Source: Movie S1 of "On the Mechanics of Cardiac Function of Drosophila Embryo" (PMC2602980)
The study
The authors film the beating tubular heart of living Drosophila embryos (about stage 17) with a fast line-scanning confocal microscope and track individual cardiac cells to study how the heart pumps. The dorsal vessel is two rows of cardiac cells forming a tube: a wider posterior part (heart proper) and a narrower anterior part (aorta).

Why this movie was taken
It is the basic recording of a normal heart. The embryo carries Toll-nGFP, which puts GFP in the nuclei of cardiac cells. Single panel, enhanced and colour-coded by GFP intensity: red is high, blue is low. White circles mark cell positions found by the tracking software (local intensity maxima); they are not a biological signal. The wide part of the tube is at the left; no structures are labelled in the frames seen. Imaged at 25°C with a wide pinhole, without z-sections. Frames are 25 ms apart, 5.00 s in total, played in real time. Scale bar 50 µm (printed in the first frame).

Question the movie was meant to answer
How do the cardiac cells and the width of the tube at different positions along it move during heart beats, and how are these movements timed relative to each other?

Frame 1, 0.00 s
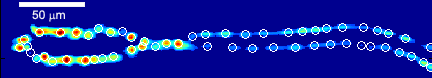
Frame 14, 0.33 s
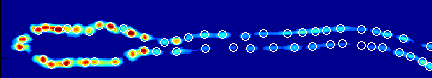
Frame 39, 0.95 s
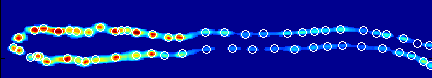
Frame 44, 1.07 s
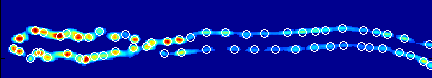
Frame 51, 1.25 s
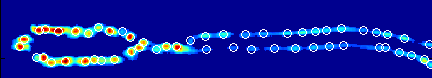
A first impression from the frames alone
The closing wave stops or passes at one fixed site, differently from beat to beat. Frames: nuclei at this site merge after the second, third and fifth beats (about 2.12, 2.85, 4.50 s) but only return to resting spacing after the first and fourth (1.25, 3.77 s). The beat already ending at 0.00 s also seems to stop short, because at 0.12 s the upper row here is not drawn in as it is at 2.12 s. The chamber contracts and the junction closes in every complete beat, so the gate lies downstream of both. The first and fourth beats followed the longest intervals (about 1.2 s, inferred, and 0.9 s). The passing beats followed 0.7–0.8 s. Established: a simple refractory block would fail after short intervals, so this is the opposite pattern. Inference: marginal coupling helped by facilitation (residual calcium, or stretch of an aorta that has not settled), or a change in contraction strength or load. With so few beats, the link to interval could be chance.

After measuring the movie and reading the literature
Some fly embryo heartbeats never close the aorta
In one normal fly embryo all five filmed heartbeats pinch the exit of the heart, but the pinch runs on into the aorta after only three of them; one mutant embryo from the same study shows a similar dropped beat, one in five.

No recording here shows calcium, voltage or flow, so what follows is motion of nuclei; the cause is inference.

The late embryonic fly heart empties into an aorta walled by the same two rows of muscle cells. As the chamber refills, a pinch forms at the heart-aorta junction. The first reader saw it run on into the aorta after some beats only. In the one normal embryo filmed this is right: the junction and first aortic pairs close in five of five beats, but the tube about 20 µm farther on closes in three of five. The two classes do not overlap under any of eight measurement settings. Closing weakens gradually over the last few micrometres before the stop. Farther forward it fades again: only two of the three passing beats narrow the distant aorta clearly, and none does so at the farthest site measured. "One fixed gate" is therefore fair near the junction but not for the whole aorta.

Passing beats narrow the tube below its resting width, later with distance, which favours a travelling contraction. Timing alone is weaker evidence, because the distended aorta of stopping beats springs back at the same moment. Chamber strength does not separate the classes, and dedicated valve cells are reported only from larval life. Load or tissue movement remains a live rival: in one of the two stopping beats the aorta had moved sideways.

A mutant embryo (Movie S3) gives independent support. Its junction closes in five of five beats; the next stretch narrows in four and not at all in one. Its more forward aorta responds in a graded, less regular way. The other two movies cannot show the aorta. In all, three stopping beats in two embryos have been seen, so nothing can be said about how common this is.

The suggested link to interval is not established. Stops follow the longer intervals in both embryos, opposite to refractory block, but the chance of this is 1 in 40 using one inferred interval and 1 in 16 without it, found after the fact. Three things speak against it: the embryos share no threshold, the beat after the shortest interval travels less far than the other passing beats, and forward reach in the mutant does not follow interval.

The paper does not discuss reach into the aorta; its Figure 2 displays one passing beat without comment, and Figure 1 only locates the valve. Partial conduction block is known in adult disease-model hearts. This is a new case of that known kind, in a nominally normal embryo.

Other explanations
1. Load or passive mechanics (outlet, suction, or tissue movement holding the aorta open): about 22%. For: in 1 of 2 stopping beats (beat 4) the aorta shifts sideways (centroid 37.9 to 33.9 px) and remains so until beat 5; recoil timing matches closing timing at x=205. Against: beat 1 stops with no shift (39.4 to 40.0); three passing beats narrow well below rest; the stop is local.
2. Weaker contraction on stopping beats: about 4%. S1 chamber minima overlap (stop 21.9, 23.3; pass 22.7, 21.0, 21.8), though the weakest of the five is a stop; in S3 the weakest chamber contraction (beat 4) passes the first stretch. In S3 the junction closes for 0.20 s in the stopping beat against 0.225, 0.225, 0.275 and 0.85 s, the shortest but by one frame.
3. Refractory block after short intervals: about 3%; stops follow longer intervals in both embryos.
4. Focus, scaling, circles or splicing: about 5%. Classes survive eight threshold/mask settings; both rows remain visible and separate in stopping beats; row intensity stays in one range; no duplicate frames.

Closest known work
PMC6908436 (opened) is nearest: in adult fly hearts with Mbl knockdown, Bru-3 or straightjacket overexpression, segments beat at different rates, called partial conduction block; calcium peaks are undetectable in the segment that does not beat. Same: a beat fails locally along a fly heart tube. Left as new: a normal-genotype embryo, a stop just inside the aorta, and beat-to-beat pass or stop at that place.
PMC13156796 (opened): valve cells differentiate after embryogenesis; bears on mechanism only.
PMC11925464 (opened by keyword): larval valve cells; only reference-list hits.
PMC4758921 (opened by keyword): larval optogenetic pacing; only a reference-list hit.
PMC7324573, PMC2944847: abstracts only. Sláma and Farkaš 2005 and Wasserthal 2007, seen as references in a check, were not readable here, and may describe variable aortic beats.

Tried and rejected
- Chamber minimum, junction closure time, resting spread and systolic opening as predictors of passing in S1: none separates the classes.
- Following interval: no pattern.
- All-or-none reach along the whole aorta: rejected; beat 5 fades before x=285.
- One shared interval threshold for both embryos: rejected.
- Half-closing time as proof of active contraction: rejected, recoil gives the same time at x=205.
- Gap tracking at x=215-245: unreliable, sparse dim nuclei.
- S2 and S4: aorta hidden, drifting or blurred.

